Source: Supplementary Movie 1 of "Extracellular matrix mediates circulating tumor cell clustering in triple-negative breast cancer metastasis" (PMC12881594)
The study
The authors ask how circulating tumor cells from triple-negative breast cancer, which often lack the usual epithelial adhesion proteins, might hold on to one another. They study the extracellular matrix sugar hyaluronan and its cell-surface receptor CD44, using cultured cells, mice and patient blood.

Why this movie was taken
It is part of the live imaging of encounters between neighboring cells. The cells are LM2 (MDA-MB-231-LM2), a metastatic human triple-negative breast cancer line, with no knockout or drug treatment mentioned for this movie. They were freshly detached into a single-cell suspension, placed in a glass-bottom chamber and filmed at once. There is one grayscale panel: anti-CD44 staining, which marks the cell surface and was used to make cellular protrusions visible. The related figure shows single optical sections; the methods give stacks of 25 planes 0.4 µm apart, a 60× oil objective and one stack every 5 min. No clock or scale bar is visible in the frames seen, so exact times are not known.

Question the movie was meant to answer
What happens at the surfaces of two neighboring tumor cells, and to their shape and position, over time?

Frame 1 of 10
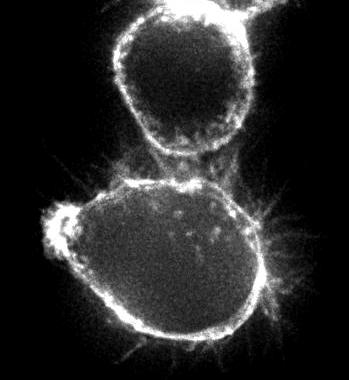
Two LM2 breast cancer cells, newly detached and rounded up, face each other across a narrow gap that their cell bodies have not closed, although fine protrusions already span it. Anti-CD44 outlines the plasma membrane and leaves the interiors dim, as expected if the antibody mostly stays outside living cells; the few spots inside the larger cell are probably endocytic vesicles or membrane folds. CD44 is a transmembrane receptor that binds hyaluronan, a long sugar polymer, and in other cells connects to cortical actin through ezrin-family proteins. Hyaluronan could therefore tether CD44-bearing surfaces without E-cadherin; direct CD44–CD44 binding has also been proposed to aggregate triple-negative cells (PMC10692920). The movie asks whether neighbors like these make and strengthen a contact, not which bond holds it.

The larger cell bristles with thin, CD44-bearing projections, including on sides with no visible neighbor, so they are not made only in response to contact. They may be actin-supported filopodia or microvilli, or the tubulin-based microtentacles that detached breast carcinoma cells make (PMC4891134); a membrane label cannot tell these apart. Between the cells, strands and veil-like membrane reach across, but one optical section cannot show which cell made them or whether they adhere. CD44 is also uneven: the larger cell has a ruffled, CD44-rich knob on one flank, and the smaller cell is brightest on its far side, perhaps against a third cell. Folded membrane could account for both without receptor clustering.

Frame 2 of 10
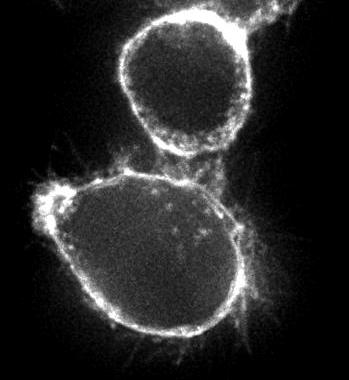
The two cells remain linked but have not closed their gap; the clearest change is that the larger cell turns by several degrees and shifts beneath its neighbor. Its CD44-rich knob swings toward the neighbor's side while its opposite flank pulls inward, and the internal spots turn with it, so the cell seems to rotate largely as a unit rather than remodel one edge. Strands and veils still span the gap, and those on the side away from the knob have shifted along with the larger cell. This fits flexible tethers between poorly anchored cells, and pulling on them could produce the turn, but drift or uneven grip on the glass could too.

The gap is at most slightly narrower, and no continuous CD44-rich seam has formed. The smaller cell's edge facing the gap thickens into a speckled, CD44-bearing band, with more signal just inside its outline than before; receptor or folded membrane may be gathering there, or the optical section may cut that surface more obliquely. The larger cell's free flank still carries many thin projections. The smaller cell's brightest edge still borders membrane that probably belongs to a third cell, which may hold it in place.

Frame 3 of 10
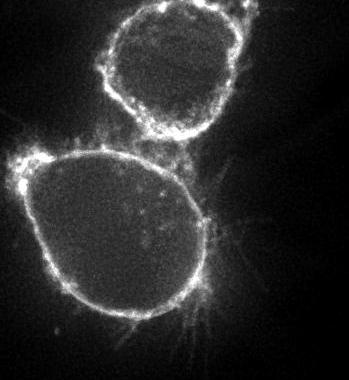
The two cells stay tethered at nearly the same spacing while the larger one slides sideways under its neighbor and turns about as much again as before, roughly ten degrees, carrying its CD44-rich knob with it. Both cells shift in the same general direction, so part of this is probably drift, but the larger cell moves farther. Strands still span the gap and now lean, as expected of flexible links, though whether they pull or are merely dragged is unclear.

CD44 on the smaller cell is now less concentrated on its far side, where the bright arc has broken into patches. The speckled band facing the larger cell, already present, thickens further and stands out from the cell's flanks. Receptor may be gathering toward the contact, but membrane folding could give the same pattern. So could a different focal plane, and the smaller cell's interior has brightened while the larger cell's has not, which hints that its section has changed. The larger cell shows no matching enrichment, and there is no shared seam.

Long, thin projections persist on the larger cell's free side.

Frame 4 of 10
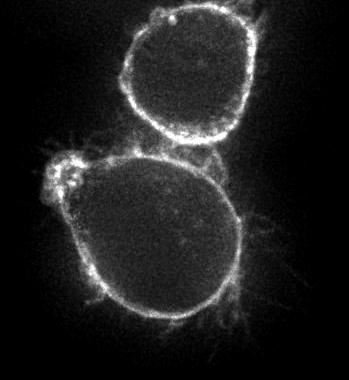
The pair stays tethered and draws closer, narrowing its gap by about a quarter, while the larger cell reverses its slide. Both cells shift back together, away from the knob side, which looks mostly like drift, but the larger cell moves about twice as far and so undoes roughly half of its earlier passage beneath its neighbor, without obvious turning. Such back-and-forth motion suits a weakly anchored cell swinging on flexible links, or one nudged by flow, better than steady directed migration. On the far side of the gap from the knob, the veil now resolves into a bowed, CD44-bearing loop joining the two surfaces. Its slack curve suggests compliant membrane rather than a strand under strong tension.

The larger cell's knob remodels into a more distinct protrusion with ring-like folds and bright spots, while the adjoining membrane straightens. This could be ruffled or blebbing membrane. Another possibility is the single pole of folded membrane, rich in ezrin, F-actin and CD44, that suspended tumor cells can keep (PMC5830403); focal plane also affects its appearance.

The smaller cell keeps its CD44-rich band facing the contact, so that pattern was not momentary. Without matching enrichment opposite, however, it remains weak evidence for a forming junction.

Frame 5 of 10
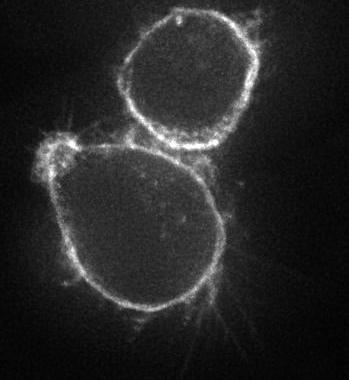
The two cells pull closer together: the larger one slides back toward the knob side, turning a little, and moves toward and past its neighbor while the smaller settles the opposite way, nearly halving the narrowest gap. Uniform drift cannot explain opposing movements, so tether shortening is now more plausible, although rolling or uneven grip on the glass remains possible. On the side away from the knob, the bowed loop has crumpled into a compact tuft, as slack membrane would if retracted or compressed. Nearer the knob, a strand has become a thicker CD44-bearing bridge toward the smaller cell.

Straight, thin fibers still splay from the larger cell's trailing side, perhaps retraction fibers or filopodia gripping the glass, though the section does not show where they end. Its knob loses its sharp ring-like folds and spreads into a frilly cap, favoring changeable membrane folds.

The smaller cell keeps its CD44-rich band, but the membranes remain separate. Its far side now shows only tufts of protrusions and no neighboring membrane. Either a third cell has separated or left the section, or the earlier structure was the cell's own folded surface; no third cell now visibly holds it in place.

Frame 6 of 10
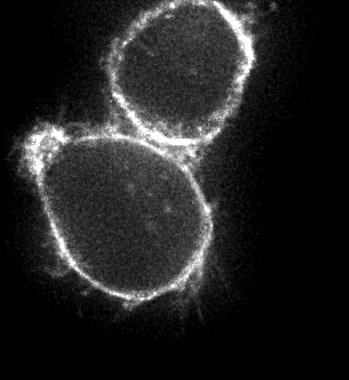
The pair consolidates its contact: both cells move the same way, which looks mostly like drift, but the larger one travels slightly farther and narrows the remaining gap. CD44-bearing membrane now occupies both edges of the contact. Beside the knob, the single thick bridge has become a broader mesh reaching up the smaller cell's flank, while on the opposite side the crumpled tuft is wedged between the two surfaces. Many short protrusions interdigitating could hold the cells by hyaluronan–CD44 links, though membrane squeezed together by the approach would look similar.

The two outlines remain distinct and rounded, so the cells have neither spread along each other nor formed one continuous seam. The smaller cell still carries more CD44 facing its neighbor than on the flanks beside the contact, about twice as much, so its band has lasted through the approach. A second CD44-rich patch persists on its far side, away from the knob, so receptor is not gathered only at the contact, and an oblique optical section could contribute to both. The larger cell's trailing fibers look shorter and fainter, consistent with release, but the higher contrast here makes that, and any apparent CD44 increase, uncertain.

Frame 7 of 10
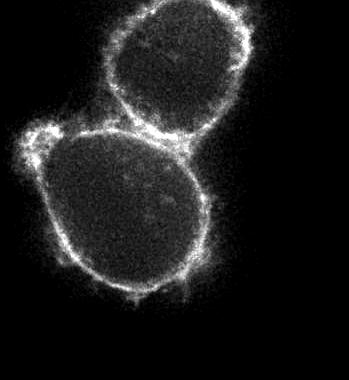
The pair now holds a tight contact and moves almost as one unit, with the spacing barely changed; this shared shift is probably mostly drift, but the link survives it. The smaller cell changes shape more than position: its flank away from the knob loses its rounded corner and straightens into a taper ending at the contact. Adhesion pulling on a compliant cortex could do this, as could cortical contraction or a different optical section. At that end, the wedged tuft has become a denser CD44-bearing bridge in which the two surfaces are harder to separate. This is the nearest approach yet to a shared seam, though overlapping membranes could simply add their signal.

The larger cell's long trailing fibers are reduced to a few short stubs, strengthening the case for retraction or release from the glass. Its knob reopens into a ring around a dim center, with faint membrane at its base, consistent with a bleb or folded ruffle. Nearer the knob, the mesh persists but the surfaces still diverge, so adhesion remains local.

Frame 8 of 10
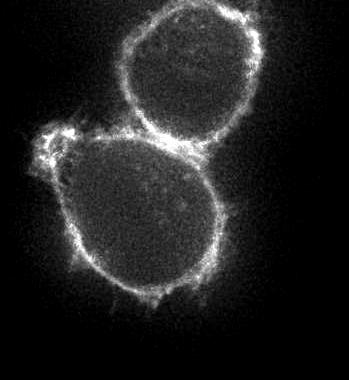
The two cells zip their contact further closed, and a short CD44-rich seam now joins them. The pair shifts together, again probably mostly drift, but the smaller cell also settles slightly onto its neighbor. Where a dim cleft still separated their membranes toward the knob side, the two edges now merge into one thick band. Local links between protrusions, possibly through hyaluronan and CD44, could draw adjoining membrane together in this way. The seam outshines most of the free surface, but two overlapping, folded membranes would roughly add their signal, so receptor recruitment is not required.

The smaller cell's tapered flank has rounded out again, so the earlier straightening was not a lasting pull by adhesion; a change in focal plane or cortical tension is likelier. Both cells stay rounded beyond the seam, so the contact has not spread widely. The larger cell keeps its folded knob and a few fine free-side projections, so its surface has not smoothed out elsewhere.

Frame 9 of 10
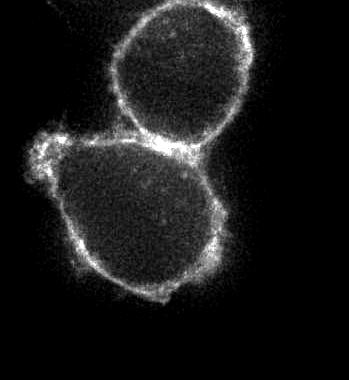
The two cells hold and consolidate their contact instead of lengthening it. At the end away from the knob, where separate CD44-bearing strands could still be made out, the membranes now blend into a compact wedge, and the seam is more continuous at about the same length. The smaller cell shifts toward the knob side more than its neighbor does, so it seems to roll or slide slightly without breaking the link.

Beside the wedge, both cells' flanks straighten and meet at a sharp angle, as expected if adhesion pulls on compliant cortex at the contact edge. The smaller cell's taper has therefore returned, so I dismissed it too quickly in the last note, though a focal change could still explain it. Toward the knob, the surfaces still diverge around a faint mesh.

The larger cell's free side now carries a thicker frill and a pointed fold, with fewer fine projections, so its surface is still remodeling away from the contact.

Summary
Two freshly detached LM2 cells go from facing each other across a gap to holding a short, close contact. CD44, a hyaluronan receptor, labels their membranes and protrusions. Hyaluronan bound to CD44 on both surfaces could link the cells without E-cadherin, but hyaluronan is not visible here, and direct CD44–CD44 binding has also been proposed (PMC10692920). Exact times are unknown, so I use frame numbers.

In frames 1–3, strands and veils span a gap of nearly constant width while the larger cell turns and slides beneath its neighbor; in frame 4 it swings partly back. The gap begins to narrow in frame 4 and by frame 5 is less than half its starting width, with slack membrane crumpled into a tuft. In frames 6–7, CD44-bearing membrane fills the narrowing space and the pair moves almost as a unit. In frames 8–9 a bright, compact seam joins the cells, spanning about a third of the smaller cell's width, and it persists in frame 10. Both remain largely rounded, so adhesion has not produced broad spreading. Protrusions probably made the first links, with adjoining membrane brought together afterwards; what force closed the gap is unknown.

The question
The movie answers this partly. Protrusions bridge the cells first (frames 1–4), the cells approach and protrusive membrane compacts between them (frames 4–7), and a CD44-rich seam forms and holds (frames 8–10). The larger cell becomes only slightly less elongated, while its sectioned area falls by about a fifth, through rounding upward, shrinkage or a changing focal plane. Both flanks sharpen beside the contact in frame 9, but neither cell flattens widely. A companion movie of a later encounter shows a longer, flattened interface, so the short seam here is plausibly an early stage. Shared movement is mostly compatible with drift; the closing gap is not.

The movie does not show that CD44 or hyaluronan causes adhesion. Summed across the contact, CD44 signal is roughly two and a half times that of two free membranes, but a similar excess already spanned the gap in frame 3. The seam therefore looks more like compaction of folded membrane and CD44 already present than late recruitment. Bivalent antibody could itself cross-link CD44, and one pair in single optical sections lacks a comparison without CD44 or hyaluronan.

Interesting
First, the larger cell keeps its CD44-rich knob throughout, although the knob never becomes the contact site. It resembles the pole of folded membrane, ezrin, F-actin and CD44 described in suspended tumor cells and proposed to aid early attachment (PMC5830403), but could be a persistent bleb or ruffle. Its persistence is clear, its identity uncertain. Imaging phosphorylated ezrin-family proteins, F-actin and a neutral membrane dye would separate these.

Second, long free-side fibers, clear through frame 5, become stubs by frame 7, and broader folds appear by frame 9. Changing contrast does not explain the loss. The cell may release the glass or reorganize its cytoskeleton as contact grows; recovery from detachment or focal change could also explain it. My confidence is moderate. Lone cells filmed as full stacks with actin and tubulin reporters would test whether contact matters and whether the fibers are filopodia or microtentacles.

Third, the smaller cell's contact-facing edge carries more CD44 than its neighboring flanks from frame 2 onward, before the membranes meet. Receptor gathering, dense microvilli or an oblique section could each do this, and a second bright patch on its far side argues against a purely contact-driven cause. My confidence is low. Full stacks with a neutral membrane dye and monovalent antibody fragments would help.

